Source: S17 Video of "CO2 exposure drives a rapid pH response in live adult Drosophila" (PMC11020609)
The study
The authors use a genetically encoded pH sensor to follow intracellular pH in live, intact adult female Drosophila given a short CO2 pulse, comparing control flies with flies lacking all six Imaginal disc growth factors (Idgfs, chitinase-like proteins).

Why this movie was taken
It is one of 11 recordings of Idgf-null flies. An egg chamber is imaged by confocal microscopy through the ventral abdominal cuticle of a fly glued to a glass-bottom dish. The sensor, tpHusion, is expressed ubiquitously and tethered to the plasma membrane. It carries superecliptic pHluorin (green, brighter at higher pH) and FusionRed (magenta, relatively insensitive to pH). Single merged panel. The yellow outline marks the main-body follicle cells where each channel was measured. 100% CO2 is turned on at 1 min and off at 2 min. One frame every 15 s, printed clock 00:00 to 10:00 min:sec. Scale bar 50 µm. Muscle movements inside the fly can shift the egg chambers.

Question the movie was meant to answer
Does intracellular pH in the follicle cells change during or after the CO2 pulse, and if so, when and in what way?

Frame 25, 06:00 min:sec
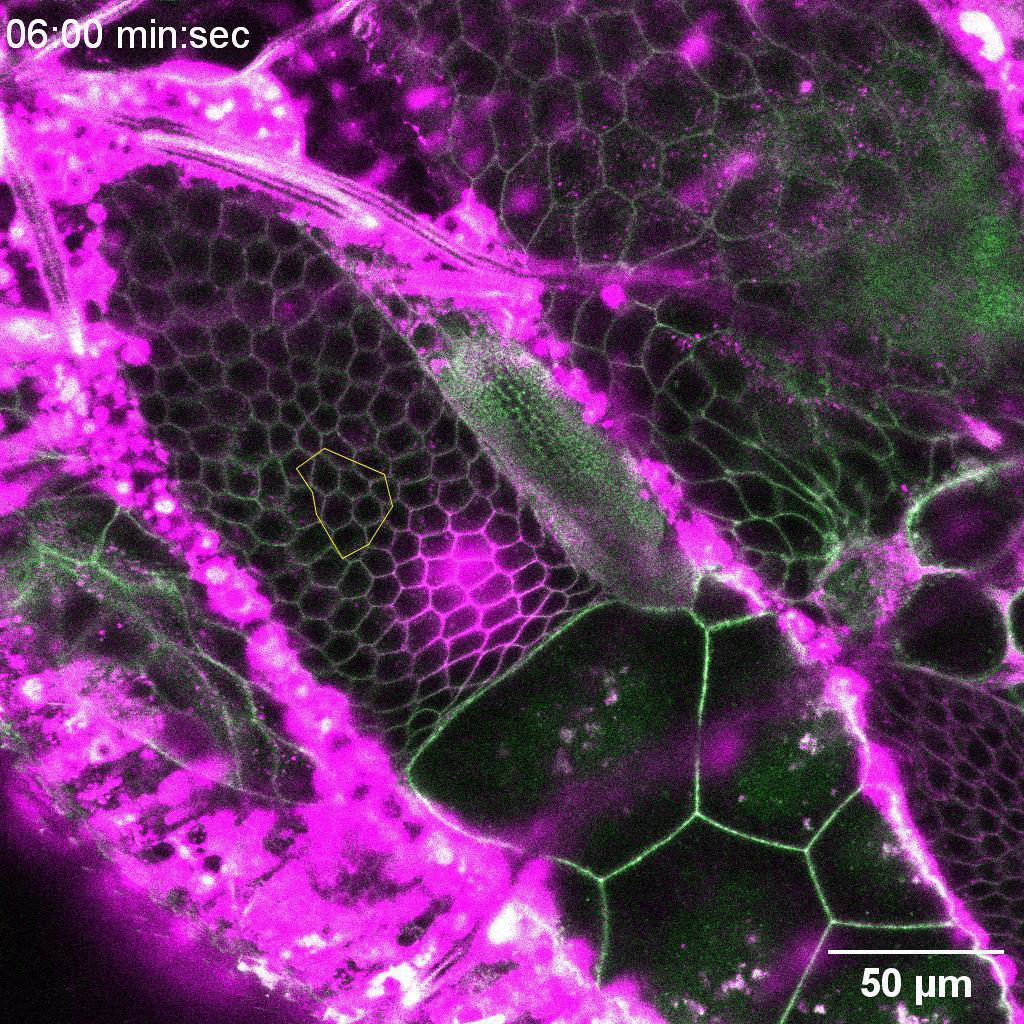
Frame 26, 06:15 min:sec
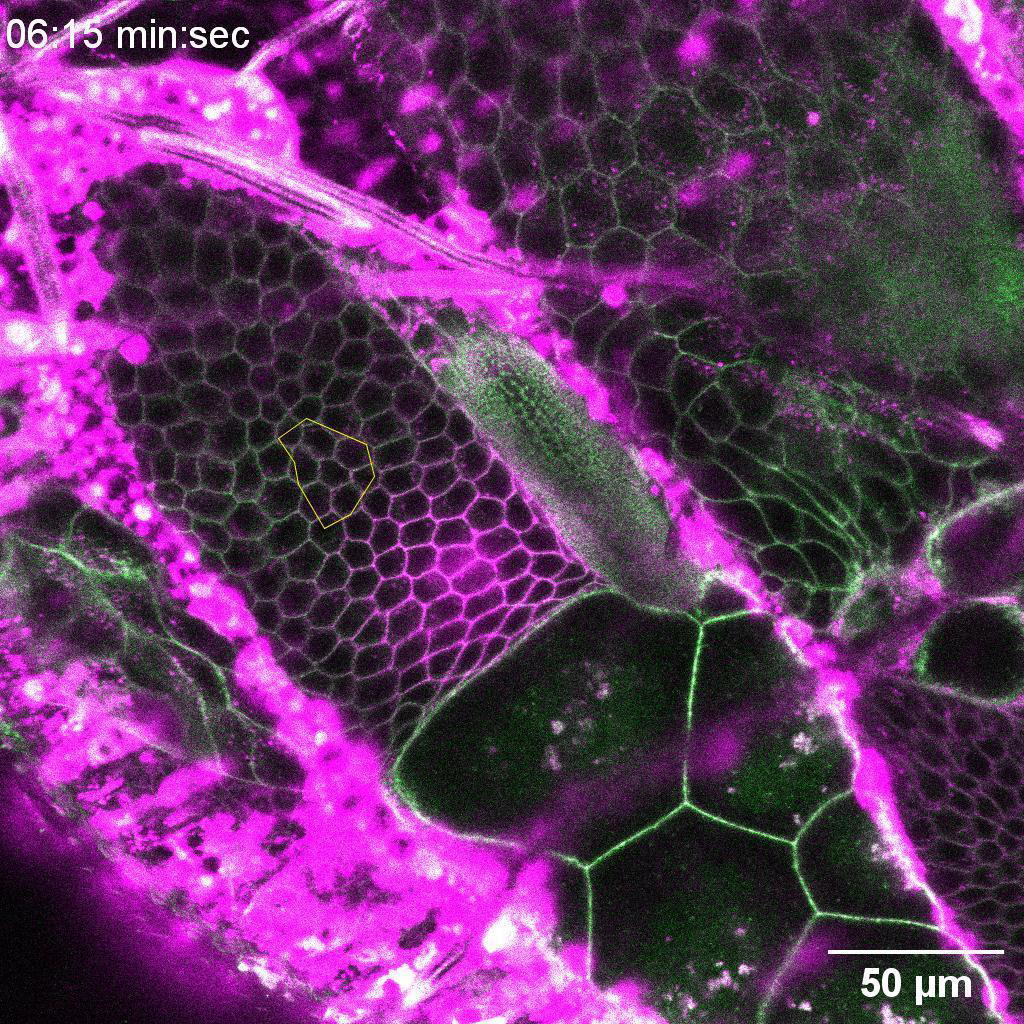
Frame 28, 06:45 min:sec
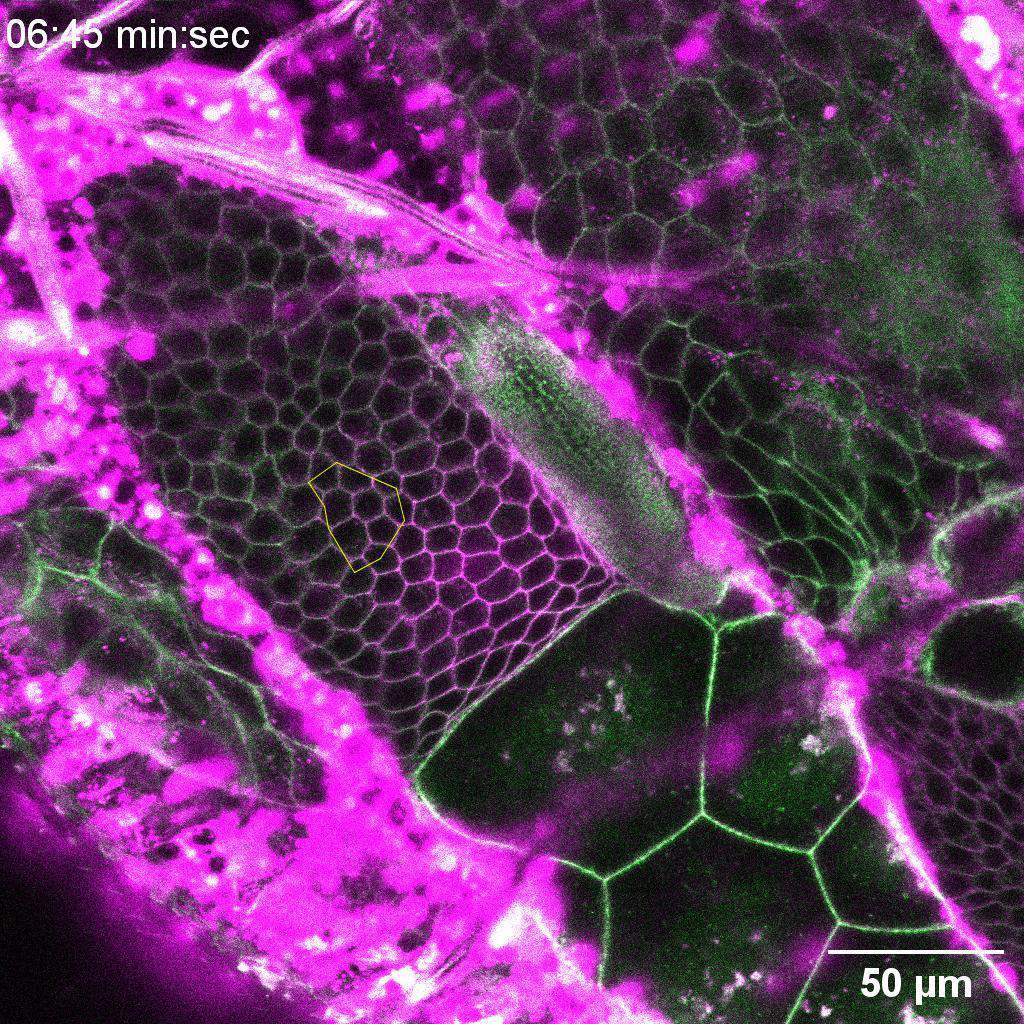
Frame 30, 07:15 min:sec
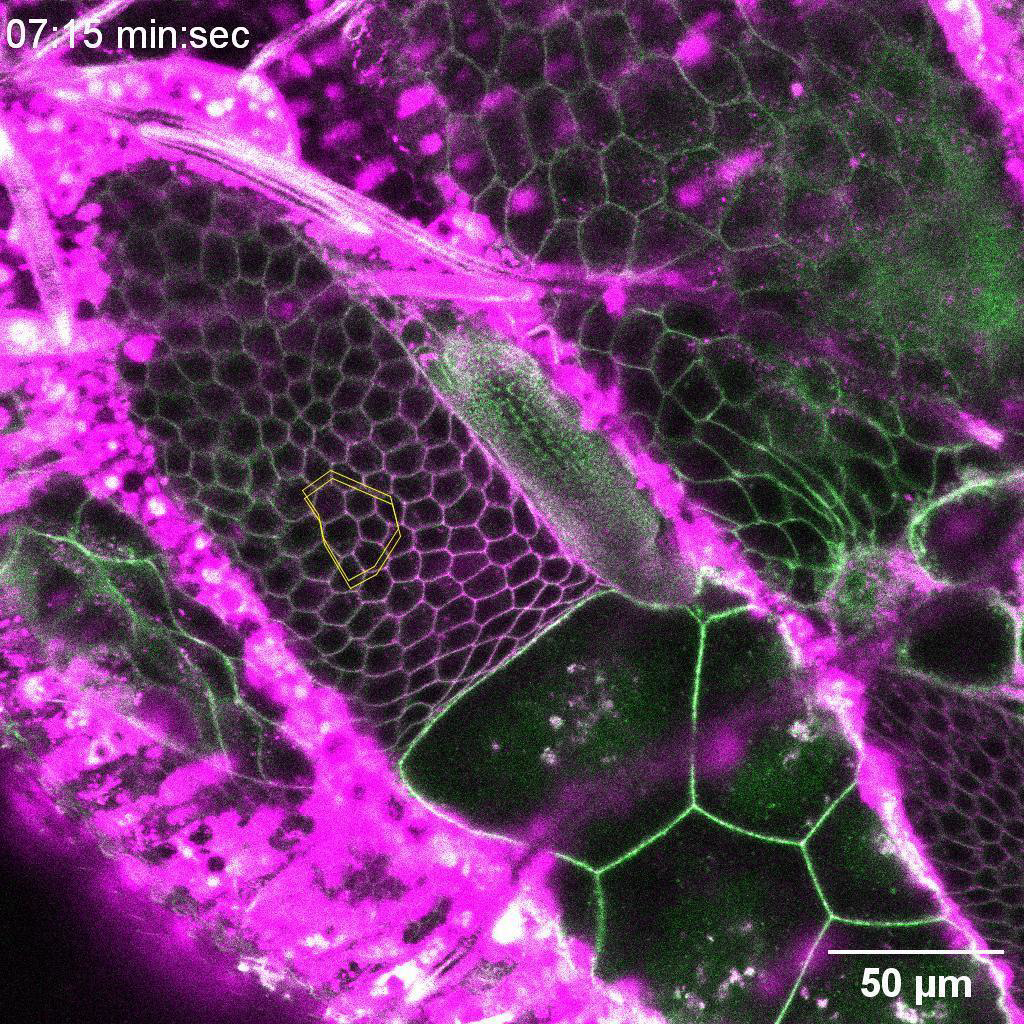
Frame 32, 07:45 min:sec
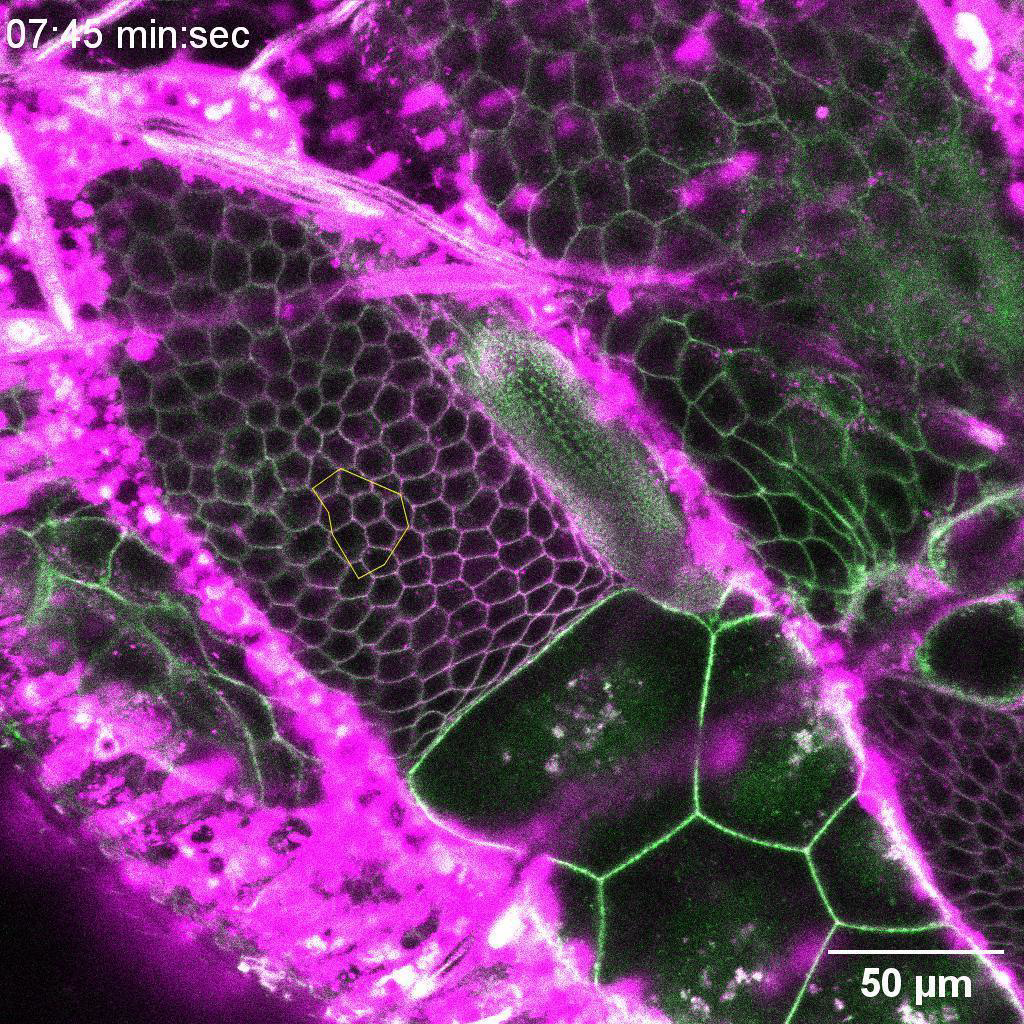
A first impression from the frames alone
A compact FusionRed-bright body appears to burst, and its red signal spreads along follicle cell outlines over several cell rows. Seen: the body is compact through 05:30. At 06:00 it is replaced by a haze and intensely red follicle outlines over tens of µm. By 06:45 the haze is nearly gone, while outlines farther out are redder and then fade slowly. Cell interiors away from the haze stay mostly dark, and little pHluorin is added. Established: lateral spaces between Drosophila follicle cells can open during yolk uptake (patency). Inference: soluble red material, perhaps from a lysed haemocyte, fat body or muscle cell, entered these spaces. The movie would then hold an accidental in vivo tracer experiment on paracellular permeability in an Idgf-null ovary. The red-only signal argues against intact sensor in neutral fluid. The dsRed marker of the mutant Idgf1 allele is one candidate. The trigger could be returning muscle force, delayed acid injury or light damage.

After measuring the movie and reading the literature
Red body bursts, dye floods between egg-chamber cells
In one living fly (1 of 6 recordings examined), a bright red body lying against a developing egg chamber vanished within 15 seconds, and red signal then spread outward for about a minute along the outlines of the covering cells, probably in the gaps between them.

What cannot be tested comes first: this is one event in one optical plane, with no z-stack, no marker for the red body and no repeat. It was seen in 1 of 6 movies examined, and in 1 of 4 Idgf-null flies.

A compact, intensely red body about 15-20 µm long appears over the anterior main-body follicle cells. It is probably not part of the egg chamber: early in the movie the epithelium slides several micrometres while the body stays put. A similar body in S16 stays intact for 10 min while its chamber moves.

Between 05:45 and 06:00 the S17 body disappears, and a red haze with brilliant follicle cell outlines takes its place. Red along borders peaks at once near the site, one frame later at 21-28 µm and around 07:15 at 36-46 µm. The profile widens from about 22 to 41 µm in one minute. Green shows no corresponding step, and nurse-nurse membranes and the neighbouring chamber show no matching wave. This is a real spread and not a focus change.

The added red differs from the membrane-tethered sensor. In frame 27 vertices are about 1.35 times as red as edges, with green near 1.0. That suits soluble material in extracellular spaces, widest where three cells meet. Some measurements are less tidy: vertex enrichment is unresolved in frame 25 at 34-50 µm, one pre-burst frame was high with a wide interval, and red over cell interiors also rises by about a quarter to a third of the border rise. A film under the muscle sheath therefore remains the main rival, at about 0.2. Late red is partly general recovery of the image, since distant red rises with green.

Two parts of the first reading go too far. Filled lateral spaces do not show patency, because spaces basal to the seal could fill anyway. One event cannot speak to Idgf loss or CO2. The red material is unidentified; isolated red bodies were commoner in four Idgf-null movies than in two controls, with settings differing between flies. The trigger is unknown.

There is a practical consequence. In a region I placed near the authors' outline, green/red fell from 0.96 to 0.73 after the burst while a distant region did not change; read naively, that is a second acidification. The authors' outline changes at this time.

The passages of the paper I read and Fig 2 do not mention the event. Dextran filling of follicle cell gaps is established. What is new is a single in vivo, point-source case of a known kind.

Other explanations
1) Body merely left the focal plane or slid away: does not explain the delayed red wave; the S16 body moves relative to tissue with no wave. About 0.04. 2) Focus shift revealing redder membranes: would change green and not be centred on the body; does account for part of the late red level. About 0.02 for the wave. 3) Red film on the basal surface or under the muscle sheath, pooling in grooves between cells: shares vertex enrichment and would explain the rise over cell interiors; against it, outlines are sharp in the same plane as green membranes. No z-stack. About 0.2 as the main location, and it may contribute the early haze. 4) Lipophilic dye or pigment in membranes: should follow green and persist; instead vertex-enriched and fading 225 to 95. About 0.05. 5) Leakage right through patent or damaged junctions: not testable; spaces basal to the seal would fill either way. 6) Red identity: dsRed from the Idgf1 allele, a soluble FusionRed fragment, or autofluorescence. Isolated compact red bodies in frame 1: 4-7 in each of 4 Idgf-null movies (G/R 0.09-0.40, one object 0.81), one object in each of 2 controls (G/R 1.0 and 0.38). Leans to a genotype-linked source, but settings differ per fly and only two controls were examined. 7) Trigger: muscle force, delayed acid injury and laser damage are not separable.

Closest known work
Nearest paper opened: PMC13741950 (part read). In living follicles dextran fills intercellular gaps of the follicular epithelium, large posteriorly and small or absent in centripetal cells at the nurse-cell border; it cites Isasti Sanchez 2021, Row 2021 and Jacobs 2025, which I did not open. Same: an extracellular tracer outlines follicle cells and marks vertices. Left as new: an endogenous point source, in an intact fly, with a spreading and fading time course, n = 1. PMC11708215 (opened, keyword search only, no match for burst, rupture, hemocyte or dextran): long in vivo oogenesis imaging. Seen only as search abstracts: PMC9269875 (locust patency), PMC7004386 (Bellymount). One search on haemocyte lysis in vivo showed no equivalent event, which is weak evidence of absence.

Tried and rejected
Phase correlation on neighbouring frames gave unstable shifts, replaced by local template matching. The automatic burst detector over six movies failed its specificity test, scoring more tiles in a control at CO2 onset (18) than in S17 (12), and is discarded. Automatic extraction of the yellow outline failed, so the ratio check uses my own fixed region and not the authors' measurement. Total-released-red sums are not used: the body is near display saturation. Gaussian fits after about 08:00 are unconstrained and ignored. The first ring centre was misplaced and replaced.

